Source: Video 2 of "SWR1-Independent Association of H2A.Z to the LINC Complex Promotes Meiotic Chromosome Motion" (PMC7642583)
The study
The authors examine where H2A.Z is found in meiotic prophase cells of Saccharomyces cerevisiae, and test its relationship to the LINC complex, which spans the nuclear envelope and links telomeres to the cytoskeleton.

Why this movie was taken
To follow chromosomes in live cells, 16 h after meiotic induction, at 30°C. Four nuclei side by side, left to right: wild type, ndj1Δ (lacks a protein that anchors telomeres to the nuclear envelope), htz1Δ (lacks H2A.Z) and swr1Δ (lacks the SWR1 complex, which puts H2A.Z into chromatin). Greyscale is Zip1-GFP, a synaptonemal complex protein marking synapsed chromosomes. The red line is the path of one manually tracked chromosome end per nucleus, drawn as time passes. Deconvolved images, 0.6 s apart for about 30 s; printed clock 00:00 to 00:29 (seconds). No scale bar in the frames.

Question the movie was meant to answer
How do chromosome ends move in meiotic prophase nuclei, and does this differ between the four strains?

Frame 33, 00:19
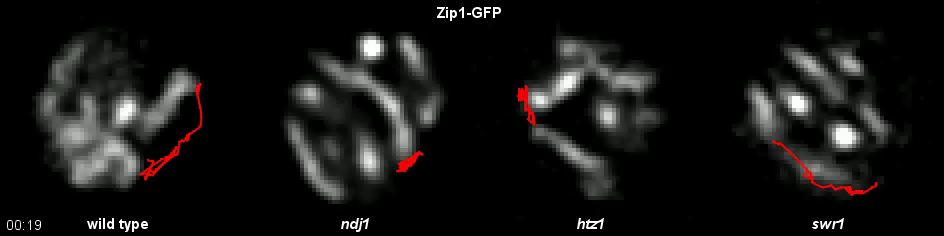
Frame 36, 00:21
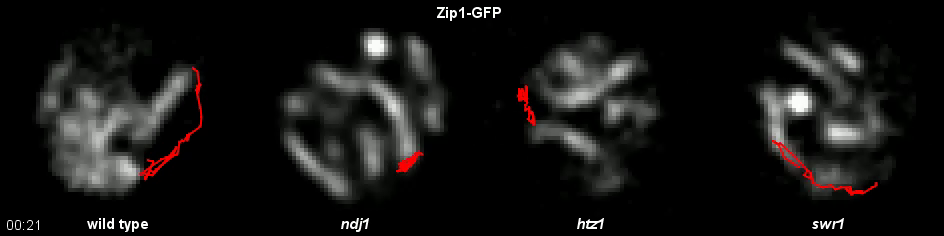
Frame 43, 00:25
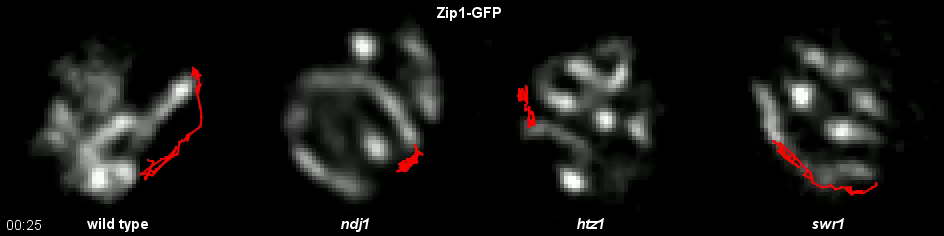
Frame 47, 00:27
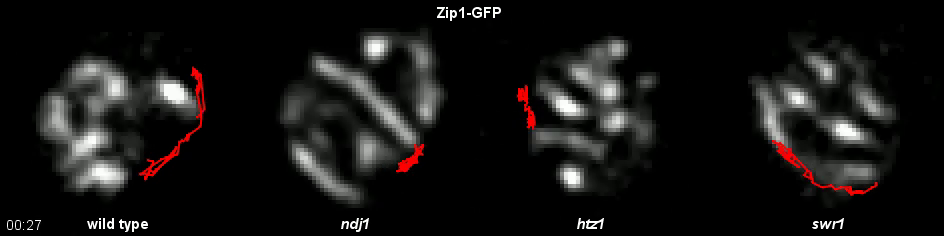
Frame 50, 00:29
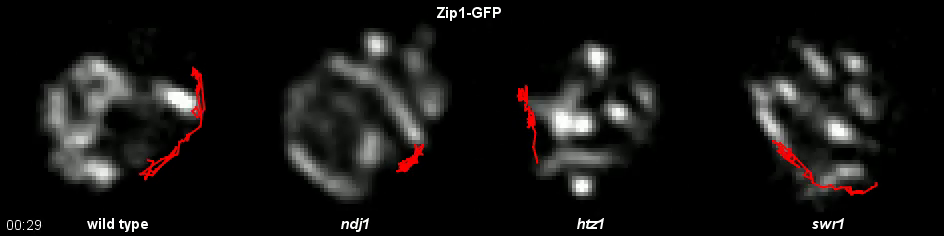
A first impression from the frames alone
Aligned chromosomes separate abruptly, and the inner end of the tracked rod moves most. Seen: by frame 45 the tracked rod and an inner strand form one nearly continuous diagonal. By frame 47 the diagonal is gone. The rod is a short, very bright body at the nuclear edge, its long axis is turned roughly across its former direction, and a wide dark gap separates it from the rest. The telomere slips only a modest way along the edge, while the inner part of the rod retreats much farther outward. A simple pull on the tracked telomere does not readily predict this. Inference: the two chromosomes may have been tangled, interlocked or transiently connected and under tension, then let go. From other work, prophase movements have been proposed to help remove unwanted chromosome connections. The rod tilting into depth as an overlapping neighbour moves away is the main alternative.

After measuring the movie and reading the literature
Paused chromosome jumps; no proven snap-apart
In one normal yeast nucleus (one event) a chromosome that had sat almost still for several seconds jumped about half a micrometre within 0.6 seconds and now looks short and bright, which fits ordinary fast meiotic chromosome movement and is not good evidence that two joined chromosomes were pulled apart.

The tests that would settle this finding, depth of both strands, two-colour labelling and more nuclei, cannot be run here. It is one event in one wild-type nucleus, and Methods mention no depth stack for Zip1-GFP.

The event is real. Between frames 45 and 46 (0.6 s) the diagonal breaks up, leaving a short bright body at the nuclear edge and a dark gap. The rod region has its second-lowest correlation of 49 steps while upper left and lower regions stay near 0.9, so it is not a splice or whole-field refocus. As a whole-nucleus change it ranks fourth in wild type, and two htz1 steps are larger.

The claim that the inner end moves most does not survive well. The authors' own track makes its largest visible extension of 49 wild-type steps here, 0.40-0.52 um. The inner end moved 0.91, about 0.6 or 0.38 um depending on how the rod is separated from its neighbour; only the first, which merges the two strands, clearly exceeds the telomere. Nor was the diagonal seamless: a dip separates the strands in 5 of 5 frames before the break, and the rod has its own end in frame 34. No lengthening precedes the event.

I therefore favour a sudden telomere-led swing out of a pause (about 70%), probably with tilt into depth (about 60%). The tilt is inferred. Rod signal is retained, 10,298 +/- 1,560 before and 11,128-12,557 after with clipped pixels, but contraction would keep it too, and the outer-window total is merely typical at this step. A supposed parallel, the left rod at frames 9-10, lost signal, and my automated event detector missed the event itself, so neither supports tilt. The inner strand also shortened in the same step, which speaks somewhat for release. Release of a tangle (about 12%) and recoil after release from actin (about 12%) stay open.

The source paper prints before and after frames in Fig. 7B without comment and plots only velocities. Fig. 8 and Supplementary Fig. 6, sampled every 8 s, cannot show it. The nearest opened paper, PMC8656277, already describes pauses, rapid motion and recoil at 0.5 s in 3D; removal of entanglements by movement is a standing proposal with genetic support in Arabidopsis. What would be new, two aligned bivalents letting go live, is not shown here.

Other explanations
1. Release of a tangle or transient link under tension, about 12%. For: strands in line just before; both change in the same step; the larger inner-end estimate. Against: dip in 5 of 5 frames; no lengthening before; the telomere itself jumps. Not excluded.
2. Telomere released from an actin cable with elastic recoil of envelope and chromosome, about 12%. For: recoil with nuclear shape change is published in yeast; the red track runs back over part of its earlier path. Against: no envelope marker here; motion is along, not inward from, the edge.
3. Whole-field focus change, splice or display artefact, about 3%. Against: other regions stay correlated and the clock is continuous.
4. True contraction of the rod or loss of its inner Zip1, about 3%. Loss is disfavoured by the retained signal; contraction is not excluded by it, only made unlikely by the 0.6 s timescale (inference).

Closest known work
Nearest, opened: PMC8656277, 3D tracking every 0.5 s in budding yeast: pauses, rapid straight motion, indirectly promoted motion, recoil with nuclear deformation. Same: a paused end moves suddenly within about half a second. Differs: one labelled locus, whereas here the rod and a neighbour are visible. What is left as new: only the possible letting-go of two aligned strands, which is unproven. Also opened: PMC2533701, Zip1-GFP pachytene movies at 1 s; argues movement removes entanglements, not directly assessed then. PMC6279386, Arabidopsis immunocytochemistry: topoisomerase II and movement help remove interlocks. Not opened (abstract only): PMC7781623, the Myo2/Mps2 link to actin. One search for live separation of connected bivalents returned no matching title or opening.

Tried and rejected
Segment length gave a 0.91 um inner step; treated as an overestimate because the inner strand is merged in (false inner-end jumps of 0.43-0.59 um at frames 32-35). Outer-window signal as a test of tilt: typical at this step (rank 24 of 49), dropped as evidence. An automated shorten-and-brighten detector gave 8, 7, 7 and 11 hits (wild type, ndj1, htz1, swr1) but missed the 45-46 event, so it fails its positive control and is not used. The wild-type left rod as a signal-conserving tilt parallel: rejected, its signal fell. The htz1 lower spot (frames 41-42, area 50 to 22 px, peak 130 to 224) shows that shortening with brightening occurs elsewhere, but its signal and depth were not measured. Splice or whole-field focus: rejected.

